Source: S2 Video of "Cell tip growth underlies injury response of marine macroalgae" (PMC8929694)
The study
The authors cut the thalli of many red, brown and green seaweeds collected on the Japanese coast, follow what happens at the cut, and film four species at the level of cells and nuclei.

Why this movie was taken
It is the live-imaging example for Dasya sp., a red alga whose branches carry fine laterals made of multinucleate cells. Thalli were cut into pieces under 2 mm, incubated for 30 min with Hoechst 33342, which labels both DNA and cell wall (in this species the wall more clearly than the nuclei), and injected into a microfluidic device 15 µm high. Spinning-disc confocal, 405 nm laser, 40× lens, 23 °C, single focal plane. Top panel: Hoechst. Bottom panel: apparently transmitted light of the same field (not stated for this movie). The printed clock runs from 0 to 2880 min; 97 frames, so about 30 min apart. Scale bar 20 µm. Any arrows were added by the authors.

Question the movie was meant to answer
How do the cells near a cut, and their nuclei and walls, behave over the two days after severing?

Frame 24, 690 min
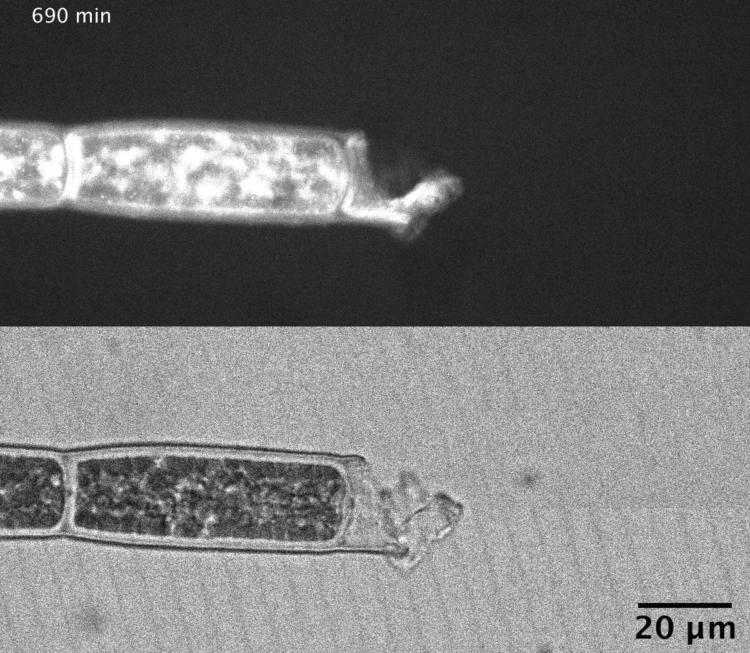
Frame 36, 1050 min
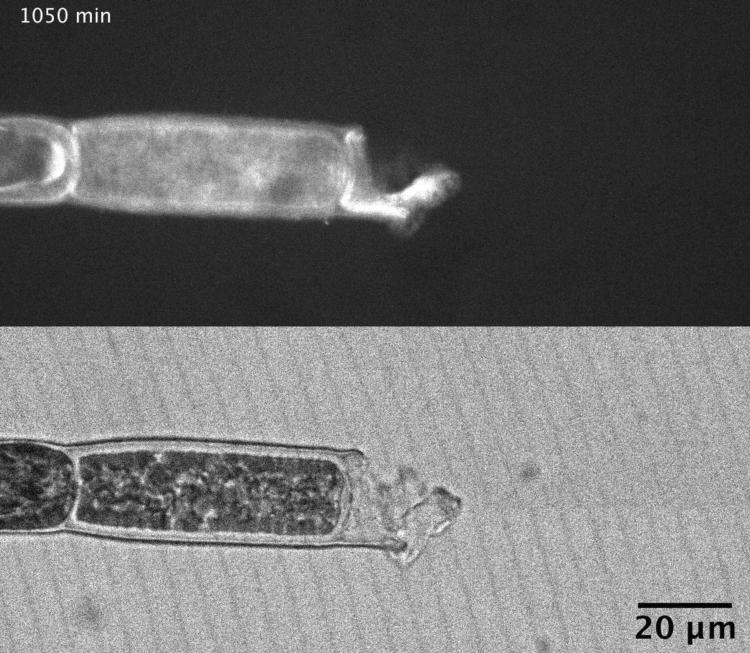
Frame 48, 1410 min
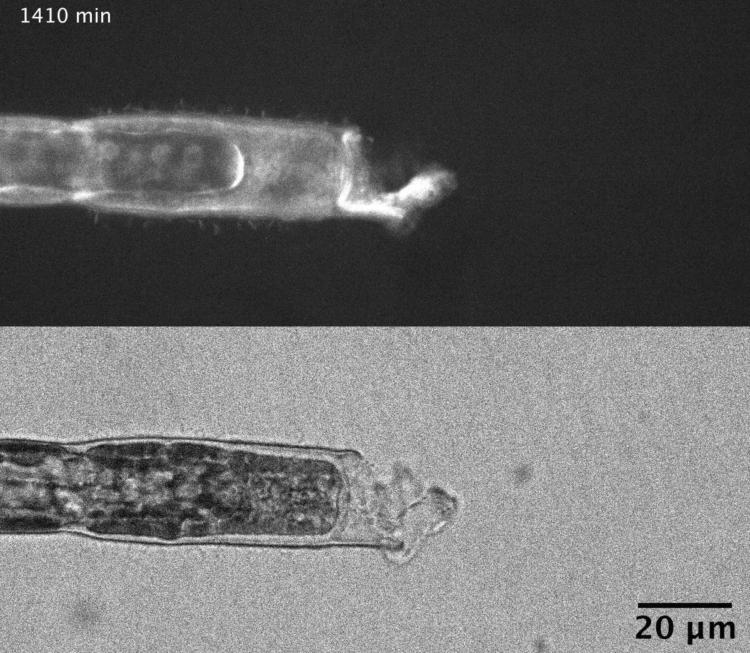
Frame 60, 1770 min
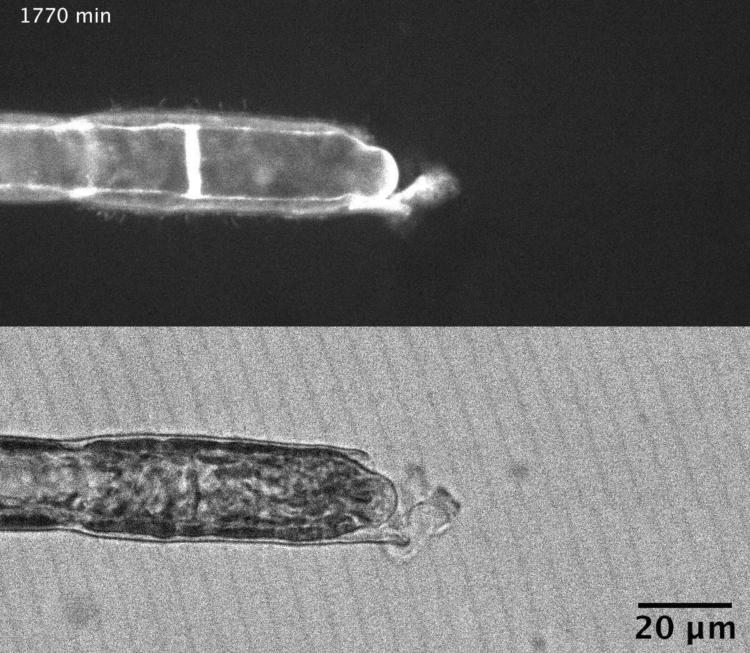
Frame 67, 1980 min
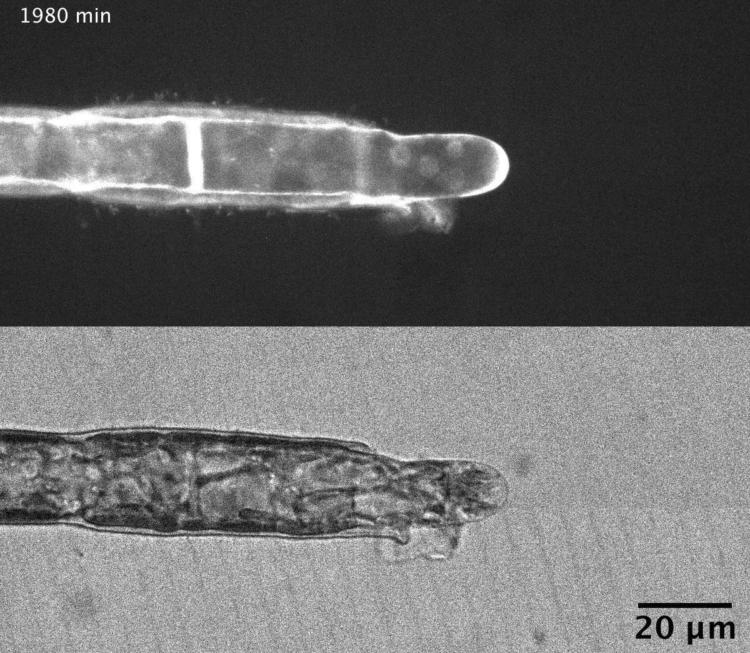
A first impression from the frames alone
A living cell replaces two dead neighbours by growing inside their walls in series. Seen: a domed tip with a Hoechst-dark interior enters the dead second cell from behind (810-870 min). It passes the old cross-wall, fills the dead end cell by about 1590 min and bulges out of its end wall by 1770-1800 min. The new wall lies inside the old one as a second contour. Established: some red algae are known to regrow or fuse through dead cells. Inference: the old walls act as a guiding sleeve, so repair can skip more than one lost cell and still restore the same axis. The background predicts neither the route nor the two-cell depth.

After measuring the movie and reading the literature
Seaweed cell regrows through two dead neighbours' walls
In one filmed filament of a red seaweed, two uncut cells next to the wound appeared to die one after the other, and a living cell from further back grew forward inside their old walls, passed the partition between them and came out at the cut.

Three tests that the full claim needs cannot be run on this film: a viability dye, a view of the rear of the second cell, and a second Dasya filament. Everything below is one filament, 1 of 1.

The film opens on a torn stub followed by two whole-looking cells with round nuclei. The cell beside the stub shrinks and floods with Hoechst within 30 minutes. In the next cell the nuclei become compact, and by 120 minutes it is brightly stained to the image edge. Contents of both then stay frozen: images 90 minutes apart match at 0.93-0.97 up to 720 minutes, then lose their match in order from the second cell to the far end of the first. Death is inferred from this.

At 870 minutes a dome with a bright new wall appears at the image edge inside the second cell; its entry was off-screen. It slows to 2 µm/h at the old partition, which bulges and is no longer a straight wall by about 1230 minutes. It then advances at about 8 µm/h through the end cell with ring-like nuclei behind it, slows at the end wall and leaves at 1740-1800 minutes. Hoechst signal falls to about 0.6 of the unpassed region at four of five positions as the front passes; the fifth failed, and a simpler one-frame contrast test was not specific. A second wall contour appears inside the old one.

The best reading is growth by a living cell from behind the second cell. A surviving rear part of the second cell remains possible, at about 15%; then only one dead cell was crossed whole. Whether the partition was torn, dissolved or stretched is unknown. That the old walls guide the tip is not supported: the cell was about 14 µm wide inside and 13-16.5 µm outside, and kept roughly straight after leaving.

The paper reports death of the severed cell and tip growth of its neighbour. Its Figure 3C begins at 1560 minutes and shows nested walls without comment; its scheme shows the intact end cell elongating. The loss of two uncut cells and the crossing are not described. Light damage may have caused the deaths.

No other movie is Dasya. In Cladophora (S4) a cell follows its living neighbour inside the old wall. In Griffithsia, repair cells entering one dead cell's space are established. What remains new is the serial passage, seen once: a new case of a known kind of repair.

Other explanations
1. Surviving rear part of cell 2 regrew (about 15%). For: that part is off-field. Against: visible nuclei collapsed, and the cell was bright and motionless to the image edge from 120 to about 780 min. Not excluded; if true, only one dead cell was crossed whole.
2. Recovered cell 1 protoplast (under 2%): the front crosses the cell 2/cell 1 boundary from behind, and cell 1's contents stay frozen until it arrives.
3. Passive turgor bulging alone (under 3%): may act at 1140-1200 min, but not ~60 µm of advance with nuclei, new side walls and septation.
4. Focus, bleaching or display artefact (under 2%): transmitted light independently shows the same ordered change.
5. Deaths caused by 405 nm light, staining or handling: plausible and untested; compatible with the regrowth, but it limits how natural the two-cell loss is. The authors note laser toxicity.

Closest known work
PMC9266221, Griffithsia monilis (keyword passages read, not the whole paper). Same: in a red algal filament, neighbours of a killed cell send elongating repair cells into the dead cell's space and fill it. Differs: one dead cell with debris removed, repair from both sides, ends in fusion; no crossing of an old cross-wall into a second dead cell in the passages read. Left as new: serial passage from one side through two undrained dead cells and the partition between them, seen once. Its reference list names Waaland & Cleland 1974 and Kim et al. 1988 on red algal wound healing; not read, and either could contain this.
PMC8929694 (source, opened): neighbour tip growth past the stub; no two-cell route.
PMC5567307 (not opened; search abstract): intrahyphal hyphae as a mutant abnormality in a fungus.
PMC5519613 (not opened; search abstract): hyphal regrowth after dissection.
From memory, a lead only: older accounts of rhizoids growing inside dead cells in Cladophora and Ceramiales.

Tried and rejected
- First automatic tip tracker locked on the static end wall (x about 346) and was discarded; the path-constrained one was checked by eye.
- Single-frame behind/ahead contrast: dropped as evidence, because frame 24 without a front gave the same sign at 3 of 4 positions. Replaced by the passage test, which worked at 4 of 5 positions.
- Transverse transmitted-light wall peaks: too noisy. Automatic width at x 560-575 in frame 70 (36.7 µm) is beyond the tip and was discarded.
- Digestion of cell 1 ahead of the tip: its bright texture fades by eye from ~840 min, but Hoechst texture SD shows no steady fall (48 at frame 24, 48 at 29, 45 at 36, 33 at 38), frame intensity fluctuates and transmitted texture stays at 0.88-0.97 to 1080 min. No claim.
- General rule that 'repair depth is set by the first survivor': removed, as it rests on one filament.
- Frames 1-5: low texture correlation (0.11-0.60) mixes collapse with framing shifts, so it was not used as evidence of death.

